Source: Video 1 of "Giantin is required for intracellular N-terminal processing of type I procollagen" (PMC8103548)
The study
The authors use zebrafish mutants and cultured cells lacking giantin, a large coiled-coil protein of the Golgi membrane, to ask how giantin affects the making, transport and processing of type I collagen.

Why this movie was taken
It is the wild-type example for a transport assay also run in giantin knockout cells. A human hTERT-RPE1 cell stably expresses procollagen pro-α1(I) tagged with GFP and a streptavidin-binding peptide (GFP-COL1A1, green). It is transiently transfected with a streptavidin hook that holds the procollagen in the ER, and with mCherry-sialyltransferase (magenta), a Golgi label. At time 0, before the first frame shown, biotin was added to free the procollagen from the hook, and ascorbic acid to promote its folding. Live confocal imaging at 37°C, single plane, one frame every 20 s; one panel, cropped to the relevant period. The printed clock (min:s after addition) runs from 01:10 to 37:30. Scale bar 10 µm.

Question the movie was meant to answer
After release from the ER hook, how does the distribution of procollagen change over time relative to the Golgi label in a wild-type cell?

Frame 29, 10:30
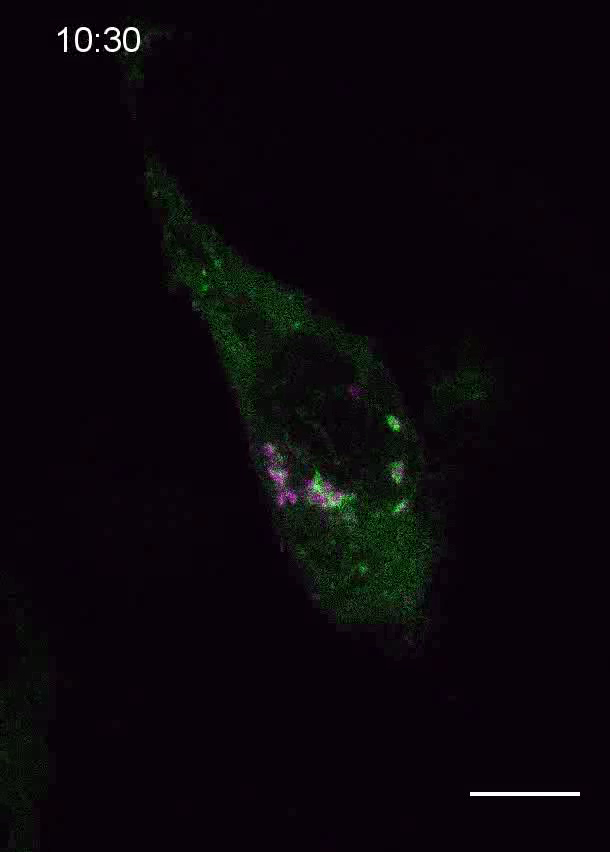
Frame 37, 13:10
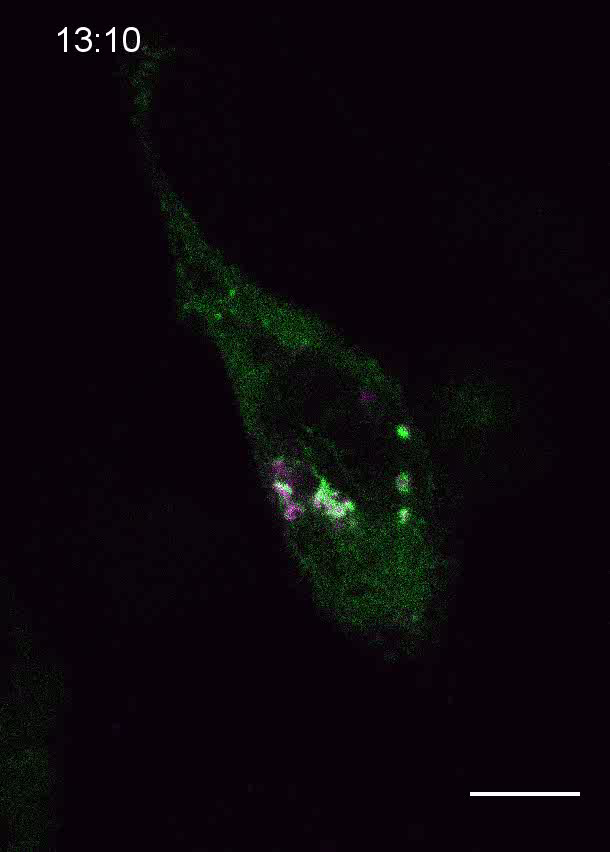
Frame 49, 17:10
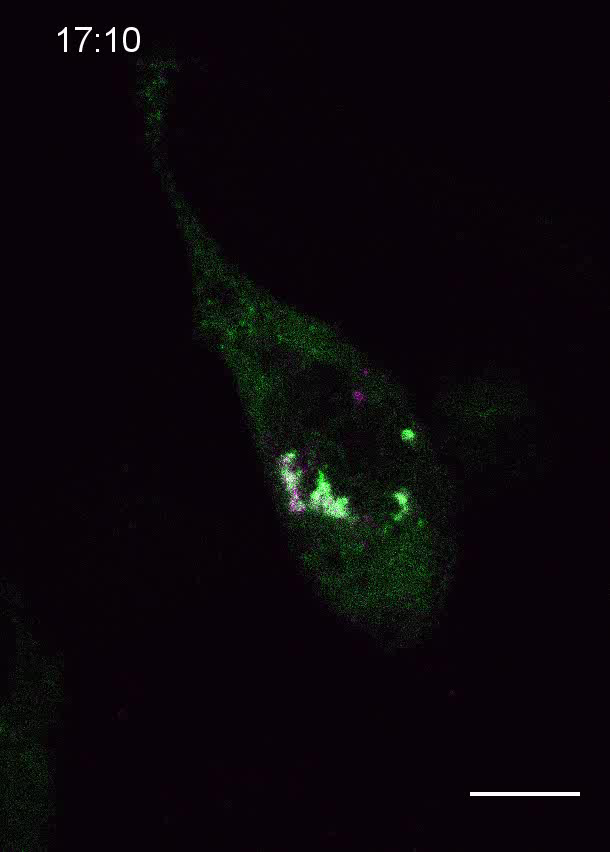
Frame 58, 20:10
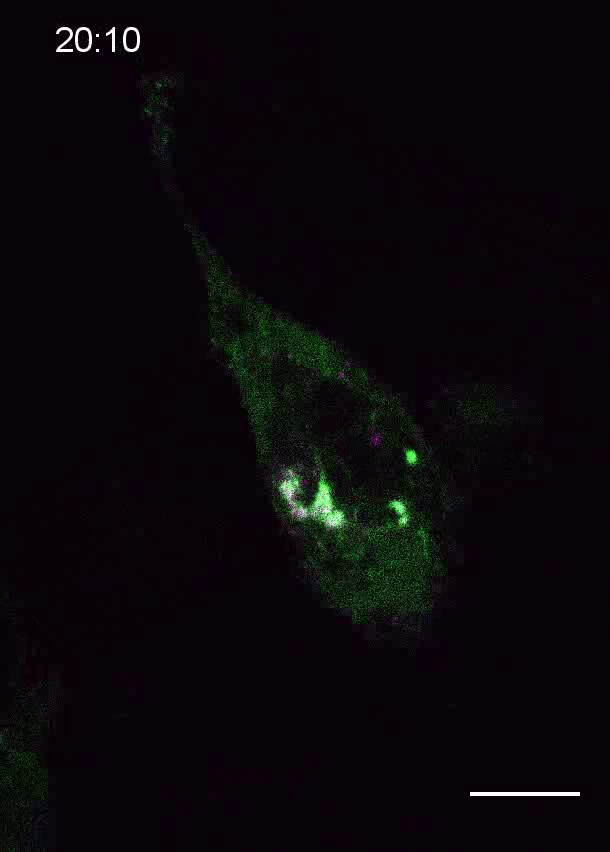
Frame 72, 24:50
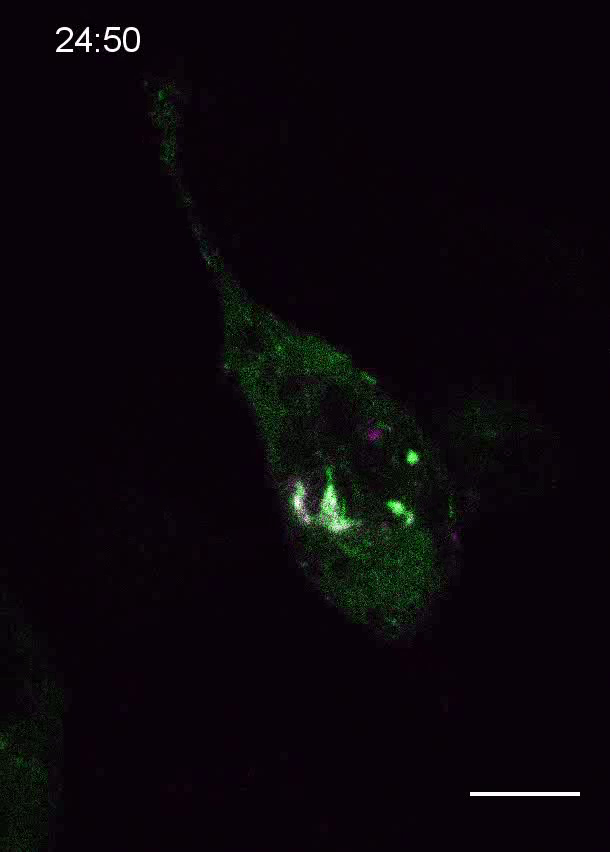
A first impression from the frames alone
Flank Golgi elements appear to exchange identity: they start with sialyltransferase, fill with procollagen, and end with almost no visible enzyme. Seen: the flank elements are sialyltransferase-only at frames 1-17, carry cargo beside the enzyme at frames 19-25, and then become cargo-dominated one after another. The farthest does so by about frame 35-37. The nearer, mixed element does so after joining its cargo-rich neighbour, by about frames 53-63. To the end both look nearly pure cargo, while the main cluster still shows both labels. Inference: isolated mini-Golgi elements may lose or export enzyme as cargo advances, with no ribbon to resupply it. Alternatively, the cargo structure may be a new ERGIC-like compartment that replaced or displaced the original element. Simple masking is less satisfying because the enzyme stays visible in comparably bright parts of the main cluster, but it is not excluded.

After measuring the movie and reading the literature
Small Golgi pieces fill without clear enzyme loss
In one cell, small Golgi pieces beside the nucleus turn from magenta to green mainly because collagen floods in on top of an enzyme signal that is still there, though one of them may have lost part of its enzyme.

Not testable here: raw unclipped channels, a GFP-only control and volumes, the tests that would settle enzyme content. What follows comes from one wild-type cell.

After release from the ER, procollagen fills the main Golgi cluster and a few small Golgi pieces along one flank of the nucleus. The first reader saw those pieces turn from magenta (sialyltransferase) to green (procollagen) and proposed that they lose their enzyme as cargo arrives.

The colour sequence is real. F1 and F2 are magenta-only until frame 17. Cargo appears beside the enzyme at about frame 19, then overlaps it, and F2 joins a third piece, F3. But with the channels separated, 3 of 3 pieces stay visible in red and blue to the last frame. F1's integrated magenta is 8208 at the start, 9265 at frames 61-70 and 6734 at the end, while its green rises about sixfold. F2 keeps 82% at frames 31-40, the main cluster 83%; F2+F3 together then show no decline. The main cluster keeps its magenta tint because it has more enzyme signal per unit of cargo.

Several measurements speak against this reading for F1. Its late magenta has almost the shape of its green (r 0.94) and is nearly proportional to it over time, so part may be leaked green. Calibrated on small green puncta, F1 would keep only 29-42%. It also ends lower than the main cluster, even uncorrected (82% against 96%).

Synthetic spots passed through video compression showed that the puncta mislead: small green-only spots gain a magenta ratio of 0.09-0.21, F1-sized ones only 0.04-0.07. With all enzyme kept the ratio is 0.23-0.29, with 60% lost 0.12-0.15; the real F1 gives 0.33. Diffuse ER bounds true bleed-through at about 0.05-0.11. With leakage 0.07 F1 keeps 67-92%, with 0.16 it keeps 46-64%. F1 is therefore undecided; F2 behaves like the main cluster.

In the knockout movie, the one satellite with a clean track keeps 81% of its magenta as cargo fills it; a second is uncertain. No second wild-type movie exists.

The paper describes cargo entering the cis-Golgi and then enzyme-positive cisternae; Fig. 3B shows the same dots changing colour without comment. Separated mammalian cisternae are known to keep their residents; yeast cisternae exchange them.

Verdict: the hue change is seen, and masking in the merged display is its main cause (about 0.9). That no flank piece lost enzyme beyond the main cluster is inferred (about 0.75). Mechanism is untested.

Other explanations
1) Partial real loss of ST from F1 alone, with bleed-through filling in. For: r 0.94, near-zero intercept, 29-42% left with leakage 0.226, lower than main at the end. Against: most of that leakage arises in compression of small spots and does not transfer to F1-sized ones; real F1 ratio 0.33 exceeds even no-ST plus 15% bleed-through (0.19-0.22); loss and leakage must cancel; F2 does not share it. About 0.15-0.2.
2) New ERGIC-like compartment replaces or displaces the element. For: cargo first appears 4.3 px to one side of F1. Against: offset closes to 0.5 px as signals overlap, no ST spot is seen leaving. No ERGIC or cis marker, so not tested directly. About 0.05.
3) Focus drift or bleaching alone. For: main magenta also falls by about 20% and later recovers. Single plane, so not excluded, and could explain F1's late fall; cannot make the green rise. Contributory.
4) Codec or clipping as sole cause: green is clipped and small spots whitened. Contributory.

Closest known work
Nearest opened: PMC5585379 (Land-locked mammalian Golgi, 2017; passages): 20 pairs of separated cis and trans cisternae never deviated more than 10% in marker intensity over 15 min while such Golgi still passes cargo. Same: separated mammalian Golgi keeping its residents. Differs: forced mitochondrial tethering, 3D imaging, soluble cargo, controlled bleaching. PMC8103548 (source, opened in passages): same cell; cargo around, then within, mCh-ST cisternae; ST not measured. PMC6504898 (yeast, 2019; opened in passages): cisternae exchange residents while cargo stays, the event the first reader proposed; three colours. PMC6294550 and PMC11811055: search abstracts only, not opened. Left as new: nothing established; only the unresolved possibility of partial loss in F1.

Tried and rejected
Small-puncta leakage (0.226) made F1 seem to lose 58-71% of its ST; rejected as decisive because compression alone gives small spots 0.09-0.21 but F1-sized spots 0.04-0.07. Chroma-subsampling and JPEG simulations gave too little leakage to explain the puncta. A first H.264 simulation did not return. Simulated codec settings are guesses. Pooled 'elsewhere' pixels may include ST-positive Golgi, so are a weak green-only control. The F3 track jumps to F2 after it joins, so they were measured together.

